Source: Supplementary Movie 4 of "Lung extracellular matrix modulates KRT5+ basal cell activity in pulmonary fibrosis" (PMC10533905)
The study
The authors place primary human airway basal cells (positive for keratin 5, KRT5), grown from bronchial brushings, on different matrix proteins or on matrix laid down by lung fibroblasts, and track single cells by time-lapse microscopy. They compare cells and matrices from people with and without idiopathic pulmonary fibrosis (IPF).

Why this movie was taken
It is an example of basal cells on a 3D fibrotic matrix. IPF lung fibroblasts were cultured for 21 days and then removed, leaving their matrix; basal cells were added and left about 2 h to adhere. Green is most likely the whole-cell dye CellTracker Deep Red, shown in false colour; grey is transmitted light. Single panel, widefield, 10x objective; z-stacks over 28 µm were projected. One frame every 5 min for 12 h (printed clock, hours:minutes). Scale bar 100 µm. Whether the basal cell donor was healthy or had IPF is not stated.

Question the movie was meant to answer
What do individual basal cells do on a fibrotic matrix over 12 h, in position and in shape, and do all cells behave alike?

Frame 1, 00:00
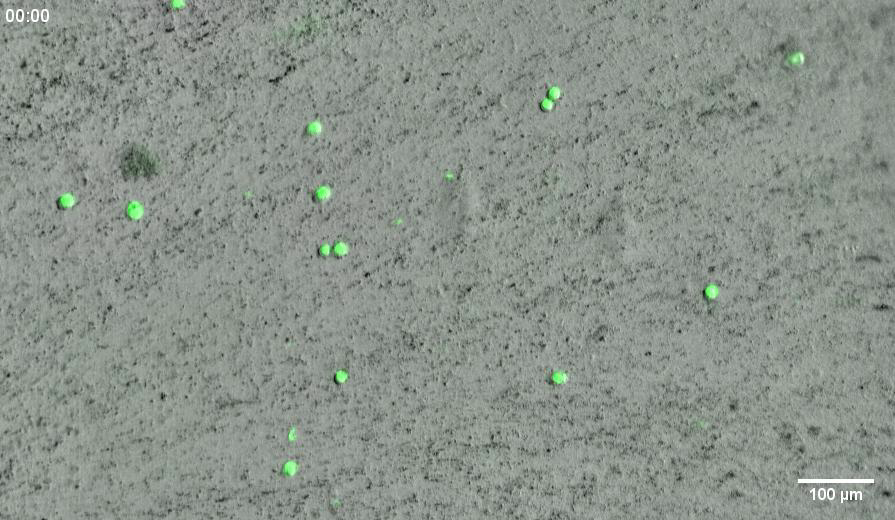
Human airway basal cells, the KRT5-positive progenitors of the airway lining, have been set down singly on matrix that IPF fibroblasts built before being removed. In the airway these cells sit on a laminin-rich basement membrane, held by integrins and by neighbouring cells. After injury they flatten, extend actin-driven protrusions and crawl to cover the gap, then divide and differentiate. Fibrotic matrix from other work is rich in fibrillar collagen and fibronectin, and in IPF basal-like cells appear in the distal lung where they do not normally belong. With the fibroblasts gone, the experiment asks whether the matrix itself, through its ligands, texture, stiffness or bound growth factors, makes these cells spread and move.

At the start the basal cells have attached but hardly spread: about 14 dye-filled bodies are compact and round, roughly 15–20 µm across, with no clear protrusions or front and rear. Adhesions are probably still young after 2 h. Most cells are isolated, so early movement should reflect cell–matrix contact, although two pairs lie side by side, from chance settling or a recent division. Smaller, dimmer labelled spots are probably fragments. The matrix is granular with faint oblique streaks, perhaps fibre alignment that could guide migration. One frame cannot show motility.

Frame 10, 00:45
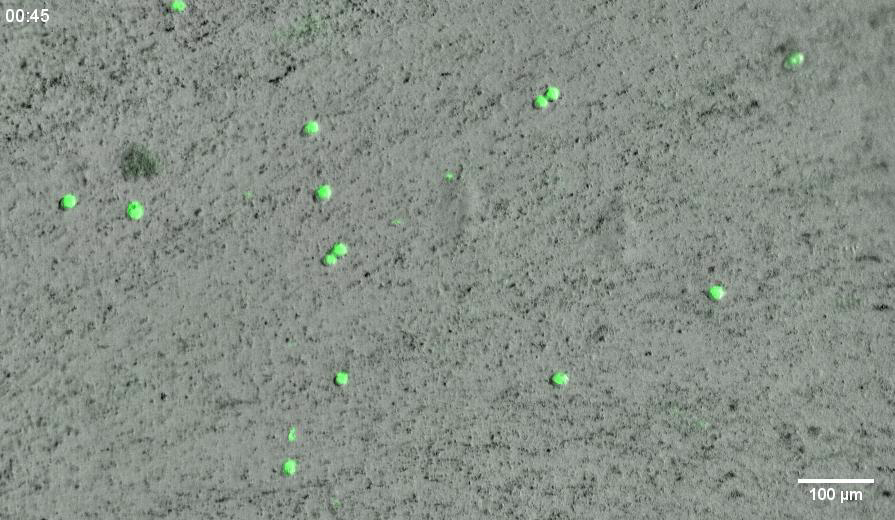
Over these 45 minutes the basal cells stay in the attachment phase: they hold onto the matrix but have not flattened or set off across it. Nearly all keep compact bodies, and most isolated cells shift by less than 3 µm. Only the right-hand cell creeps as far as 6 µm and one upper-central cell about 4 µm, in different directions while the matrix stays still, so this is not stage drift. One or two outlines turn slightly angular. That probably marks the first actin-driven probing and integrin anchorage, though no clear protrusion is resolved.

The largest movement is within the pairs. In one, the smaller cell swings roughly 45° around its nearly stationary partner, mostly in the first 15 minutes, and then holds its new position. The other pair also turns, more modestly, and shifts several micrometres. Staying in contact suggests that the partners adhere, perhaps through early cadherin junctions, while their grip on the matrix is still loose enough to allow pivoting; active crawling around the neighbour is also possible. So behaviour already differs between cells, partly with neighbour contact.

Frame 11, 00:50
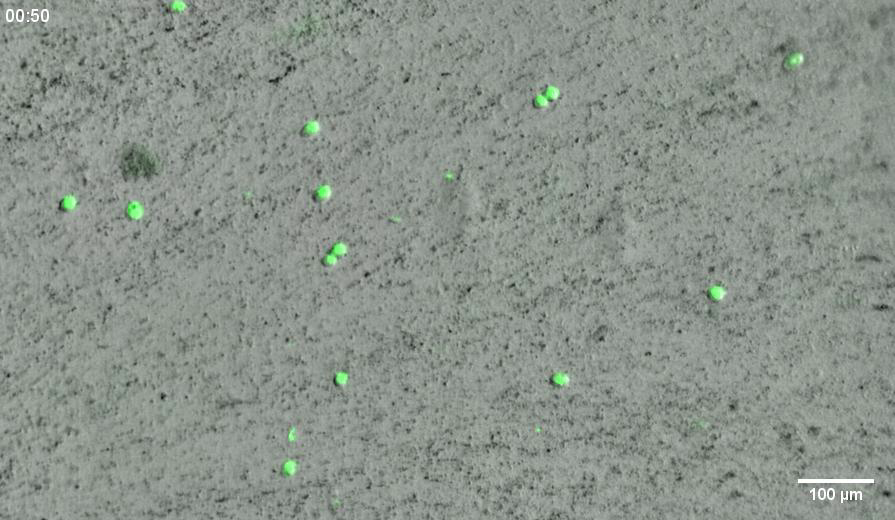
The basal cells are still held in place and rounded, with no resolvable spreading or travel in these five minutes. Isolated cells keep their positions to within a micrometre or two, and small differences in their outlines are no larger than frame-to-frame variation. Both pairs stay in contact and keep nearly the same orientation, so the earlier pivoting has not resumed. That fits partners whose grip on each other or on the matrix has firmed up, but a pause would look the same over so short a time.

Cells can remodel cortical actin and cluster integrins without changing their outline at this magnification, so this stillness does not mean they are inactive. It does show that nearly three hours after seeding, counting the adhesion period, this fibrotic matrix has not yet triggered rapid crawling. A tiny dye-bright speck newly visible near one isolated cell is probably a drifting fragment, since that cell shows no matching loss or protrusion.

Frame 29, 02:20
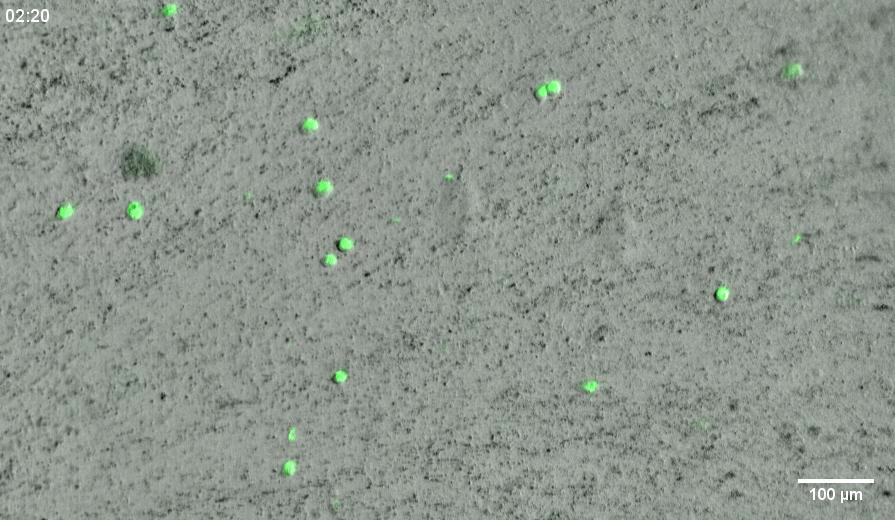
The basal cells are now diverging: one has begun sustained migration while most still only shuffle. An isolated cell in the lower part of the field travels about 40 µm in one direction, averaging roughly 27 µm/h and moving somewhat faster after the first half hour. Neighbours stay put or shift up to about 15 µm in other directions, so it is not carried by stage drift. Its persistence suggests a stable front, with actin pushing and integrins gripping ahead while adhesions release behind. Its body stays compact, so it may crawl on a thin lamellipodium unresolved here, or with little spreading. Its path roughly follows the local matrix streaks, but one cell cannot establish guidance.

The central pair pivots again, then separates by 02:20 as the upper cell moves off, so the earlier stillness was a pause and any junction was weak or reversible. The other pair rotates but stays joined. A small labelled body drifts in and stops, probably a fragment.

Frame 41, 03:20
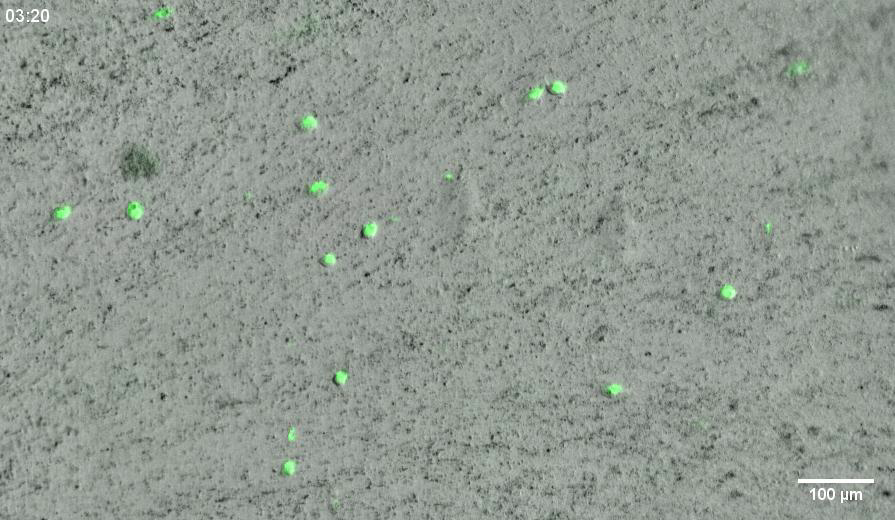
A second mode of migration now joins steady crawling: stop-and-go movement. The lower migrating basal cell keeps its direction, covering roughly 30 µm at nearly constant speed, so its front–rear polarity has lasted for well over an hour. The cell that left the central pair moves off quickly, gaining about 35 µm mostly between 02:30 and 03:00, then stalls, while its former partner stays put. That run probably reflects short-lived polarity, perhaps triggered by contact repulsion. Both tracks roughly follow the local streaks, which weakly supports guidance.

The last joined pair now pulls apart, its centres going from about 17 to 31 µm, as one partner elongates. Crawling forces therefore exceed any cell–cell adhesion here. Spreading has begun elsewhere too: the upper-left cell and one upper-central cell lengthen and shift about 11 and 7 µm, and the isolated cell at the far upper right stretches from about 28 to 34 µm, dims and loses its bright rim, as a flattening cell would. Several neighbours remain round and nearly still. The small right-hand body jumps nearly 50 µm within ten minutes, then stops, which suits a loose fragment rather than a crawling cell.

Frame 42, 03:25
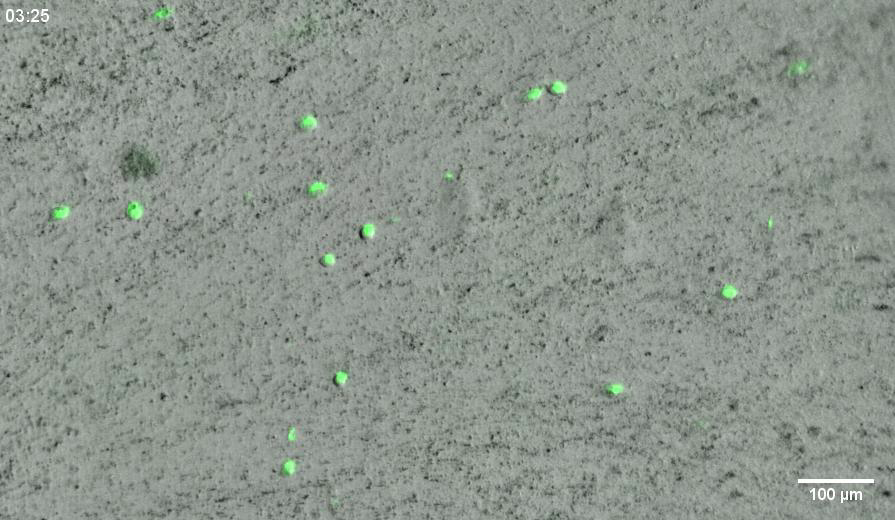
The basal cells keep the behaviours already established, and five minutes adds only small steps. In the recently separated pair, the elongated partner moves about 2 µm further away while the rounder one stays put, so their centres are now just over 30 µm apart. The separation is therefore driven mainly by one cell, which probably has a polarised cytoskeleton and is pulling against its own matrix adhesions. It is still elongated, which argues against a passing shape fluctuation.

The isolated cell in the lower right part of the field advances a similar distance, equivalent to a little over 20 µm/h, but a step this small is close to measurement error. One central cell becomes slightly rounder as it shifts about 2 µm, perhaps a brief loss of spreading. Most others hold position, so motility remains cell-specific on this shared matrix. The small right-hand body moves about 7 µm, again more like a loose fragment than a crawling cell.

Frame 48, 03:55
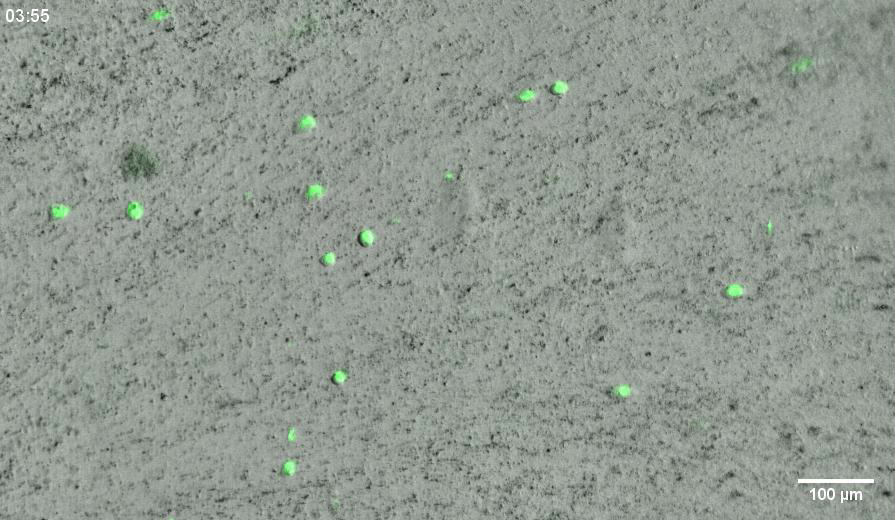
The migrating basal cells keep their polarity but move more slowly, and a cell that had stalled starts again on a new heading. In the separated upper pair, the elongated partner crawls another 10 µm away at a steady pace while the round one barely shifts, so their centres are now about 45 µm apart. Directed movement this far from contact suggests that the cell now has its own stable front, whatever triggered the separation. The lower-right migrant also advances about 10 µm, nearer 20 µm/h than its earlier 30, and ends rounder; its rear may have retracted.

The cell that apparently left the central pair, still nearly round, moves about 10 µm, mostly in the first 15 minutes. It now crosses the local streaks and comes slightly closer to its former partner, which weakens both strict fibre guidance and lasting repulsion as explanations. Elsewhere, one right-hand cell shifts about 7 µm and lengthens, while several others stay rounded and nearly still.

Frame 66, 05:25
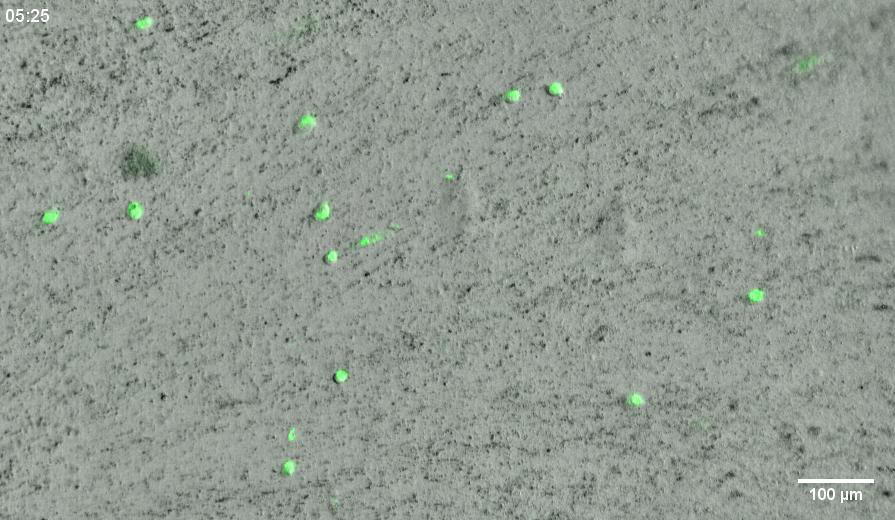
One central basal cell, probably the one that left the central pair, changes state: it spreads along the matrix with little net travel. It is still compact at 04:10, lengthens by 04:25 and is thin by 04:40, then holds at about 40 µm (nearer 55 µm with a faint tip, where a dim spot already lay). Its dye turns dim and patchy, as expected if the cell flattens. Integrin adhesions have probably outpulled cortical tension, with the streaks setting the axis. Dye loss from a dying cell is possible, but the stable elongated shape favours spreading. It is not the only one: the far upper-right cell also stays dim and drawn out to about 35 µm, shifting only about 7 µm.

Most movers do not flatten this far. The cell above the central one moves nearly 30 µm across the streaks, drawing out a transient tail before becoming compact again. The right-hand cell covers a similar distance and the upper-left cell about 24 µm, while the lower-right migrant slows to about 14 µm/h. The elongated upper-pair cell rounds up by 04:40 and nearly stops, so its polarity was not lasting. Several cells remain still.

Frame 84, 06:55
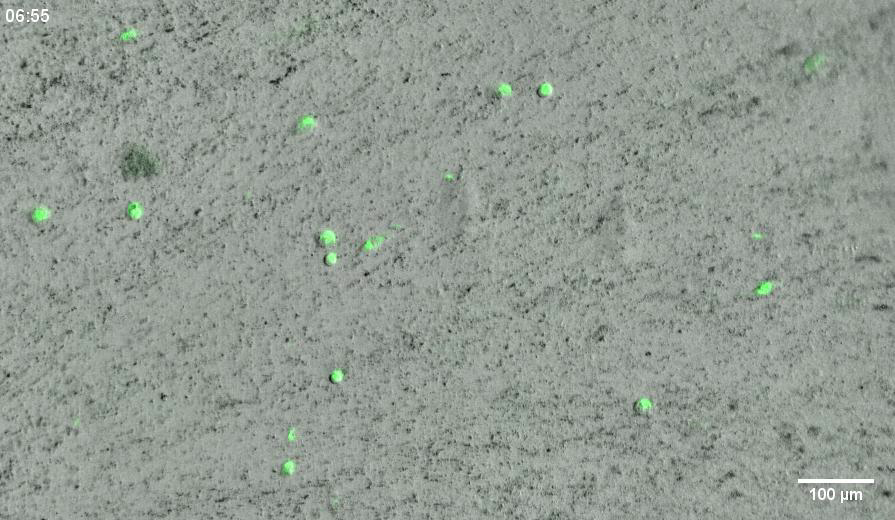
Spreading proves reversible: the central flattened basal cell stays thin until about 06:25, then draws in to little more than 30 µm by 06:55, hardly changing position. Actomyosin tension probably now outweighs weak adhesions at its ends. This active shortening also argues against simple dye loss from a dying cell. A faint tip stays behind, so it is a separate deposit or shed membrane, and the earlier 55 µm length was probably an overestimate.

The cell above it crawls steadily about 35 µm across the streaks, lengthening and then rounding, and nearly reaches the stationary cell left behind when the central pair separated. Their centres close from 60 to 28 µm, so nearby cells do not consistently repel; attraction or chance remains possible.

In the separated upper pair, the right cell first approaches by about 15 µm, narrowing the gap from nearly 60 to about 46 µm, then steps back while the left cell also moves off, and together they reopen it to about 54 µm. The upper-left cell travels about 25 µm, while the lower-right migrant slows to about 9 µm/h. Several cells remain fixed.

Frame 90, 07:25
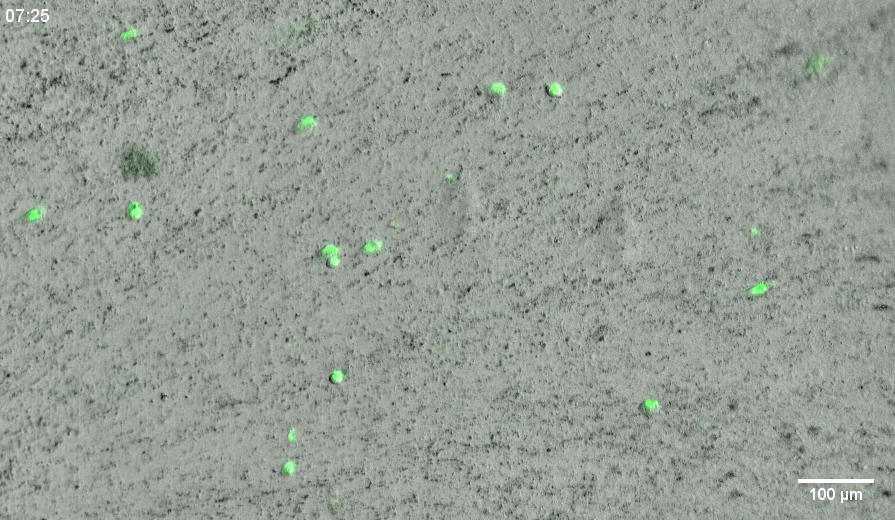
Contact is now re-established by migration: the cell that had been crossing the streaks closes on its stationary neighbour, the former partner of the central cell, and meets it. It advances steadily by about 16 µm, the outlines touch at about 07:05–07:10, and their centres draw in from 28 to about 14 µm. The neighbour shifts only about 4 µm, mostly after contact, so it is probably pushed or pulled. The migrant keeps pressing in rather than recoiling, which argues against immediate contact repulsion; cadherin adhesion may be starting, but touching does not prove a junction.

The opposite happens in the separated upper pair, where both cells now crawl directly apart, about 10 and 13 µm, widening the gap from roughly 54 to 76 µm. The partially retracted central cell rounds up further, consistent with continuing contraction. The lower-right migrant recovers to about 15 µm/h, so its slowing was temporary. The right-hand cell, which had been working outward for hours, lengthens and steps back about 8 µm, so its front has probably weakened or switched ends. Several others remain fixed.

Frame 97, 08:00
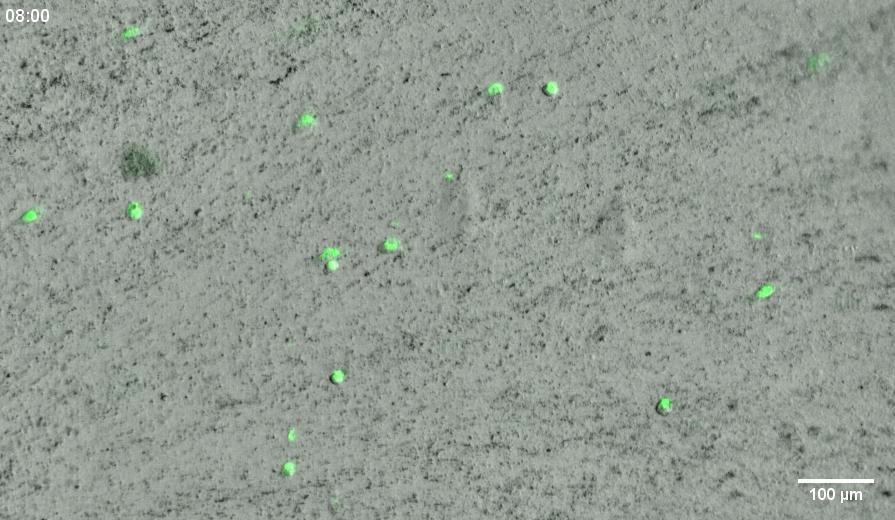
The central basal cell that had flattened and then contracted now repolarises and crawls, which shows that its spreading was a reversible state. Still lengthened, it begins to edge forward from about 07:30, becomes rounder by 07:50 and covers nearly 19 µm in the last 20 minutes, away from the touching pair. This travel makes death an unlikely explanation for its earlier dim, patchy dye. Actomyosin contraction probably freed its old adhesions and let a new front form, though no protrusion is resolved.

The two cells that met stay in contact and shift together by about 5–7 µm, their centres still about 14 µm apart. Touching for some 50 minutes suggests adhesion, although earlier pairs also held together before separating.

In the upper pair, separation stalls and the right cell steps back about 5 µm at the end. The lower-right migrant speeds up after 07:40 to about 40 µm/h while compact, so fast travel does not require visible spreading. The right-hand cell turns again and regains about 10 µm, so its heading is unsettled. Several cells remain fixed.

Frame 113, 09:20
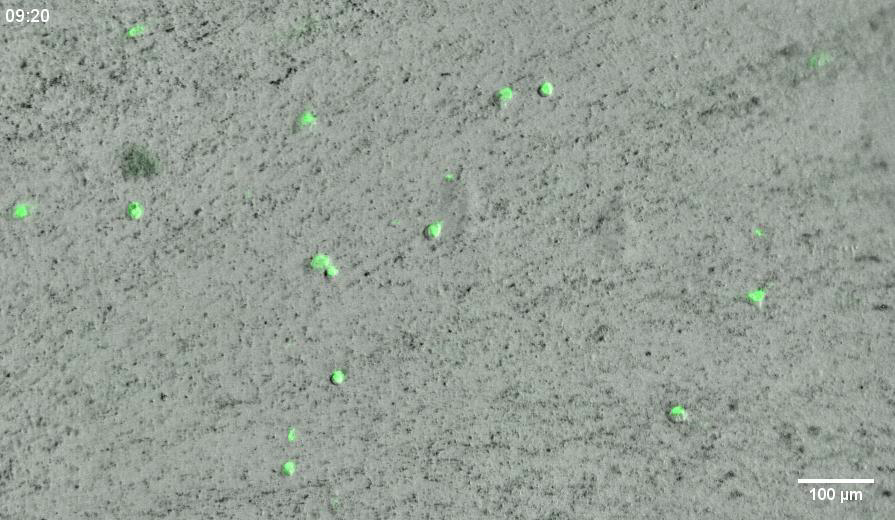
Repolarisation has given the central basal cell a sustained migratory state: after flattening and contracting, it now crawls almost steadily for about 60 µm, averaging 45 µm/h. It stays compact and follows the local streaks, so matrix alignment may be helping to stabilise its front, though other cells have crossed these streaks. The faint deposit stays behind as the cell leaves, confirming that it is separate.

The touching pair remains joined but pivots about 40°, mostly after 08:55, as the larger cell swings around its partner and their centres move to just under 20 µm apart. Contact lasting more than two hours strengthens the case for adhesion, but the junction is evidently flexible.

The upper pair reverses its separation, closing from about 74 to 54 µm; the left cell flattens, then gathers itself and trails a short tail, probably a rear still gripping matrix. The right-hand cell becomes three-cornered and, after 08:40, moves about 13 µm back toward where it came from, suggesting that competing protrusions precede a turn. The left-edge cell creeps another 13 µm outward. The lower-right migrant slows to about 15 µm/h, and several others remain fixed.

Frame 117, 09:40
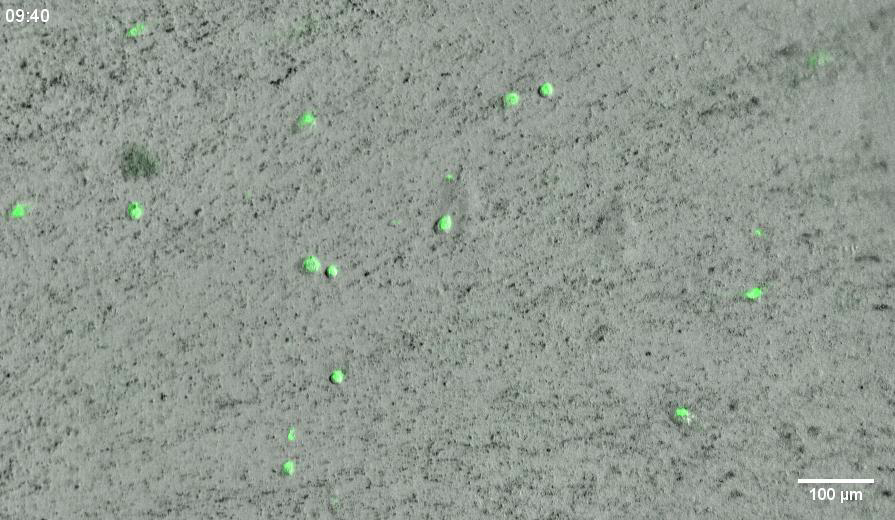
Cell–cell contact gives way again: the pair that had touched for more than two hours separates, so any cadherin junction was too weak to hold against crawling forces, and the earlier case for lasting adhesion is weakened. A gap is already visible by 09:25 and widens steadily, as the larger cell crawls about 10 µm away while its smaller partner stays put; their centres go from about 20 to 29 µm. The earlier pivoting was probably this cell repolarising around its neighbour before leaving.

The central migrant keeps its compact shape and covers about 15 µm, still near 45 µm/h, so its polarity remains stable. The right-hand cell loses its lower corner by 09:40 and becomes spindle-shaped, shifting about 6 µm, as expected if one of several competing protrusions or adhesions has been withdrawn. In the upper pair, the left cell rounds up and moves about 10 µm, closing the gap to roughly 47 µm. Several other cells stay fixed.

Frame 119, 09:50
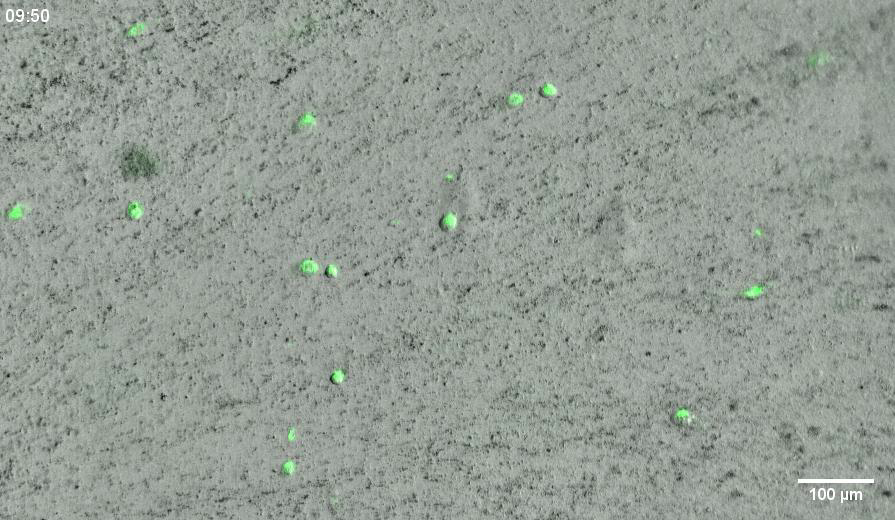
The basal cells mostly carry on in the states they already had, and the clearest travel still comes from the central migrant. It advances another 7 µm or so along the streaks in two similar steps (about 41 µm/h, close to its earlier pace given steps this small) and ends slightly rounder. Its front has probably stayed stable, with the rear being drawn in as it goes.

In the pair that parted, the larger cell moves about 5 µm while the smaller stays put. That is the same pace as before, near 30 µm/h, but its course swings partly sideways, so the gap widens only from 28 to about 31 µm. It is not rebounding toward its partner, and its departure no longer points directly away from the old contact.

The upper pair stops closing: both cells now move about 3–6 µm the same way, leaving them roughly 46 µm apart. Following is possible, but so is chance agreement over ten minutes. The right-hand cell stays spindle-shaped and nearly in place, so elongation alone does not produce travel. The lower-right cell barely moves, and most others remain fixed.

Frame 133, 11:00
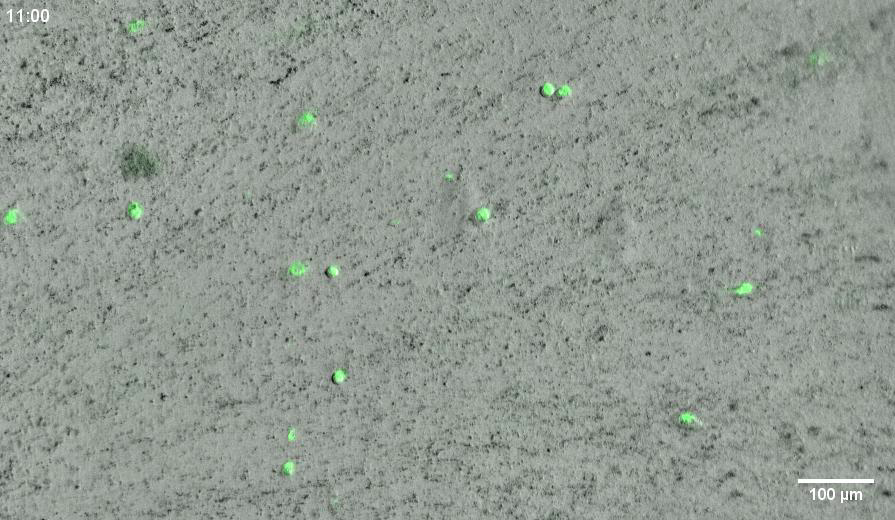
Contact here neither stops nor reverses a migrating basal cell. In the upper pair, the left cell crawls up to its nearly stationary partner, touches it by about 10:15–10:25, then passes around it to emerge on the far side by 11:00. It covers over 60 µm, with centres closing from 46 to about 15 µm at 10:50 and opening to about 22 µm. Its polarity has probably survived the encounter, using the neighbour as a pivot through weak, renewable adhesions; the partner's stillness suggests a firmer matrix grip. This argues further against consistent contact repulsion.

The central migrant travels about 45 µm, still compact, but bends away from the streaks and slows near the end, so alignment biases its path at most. The larger cell of the parted pair withdraws another 13 µm, mostly before 10:30, then stalls with broader, patchier dye, probably spreading again. The right-hand spindle advances about 13 µm with its tapered tip leading, suggesting a front protrusion. Several others remain fixed.

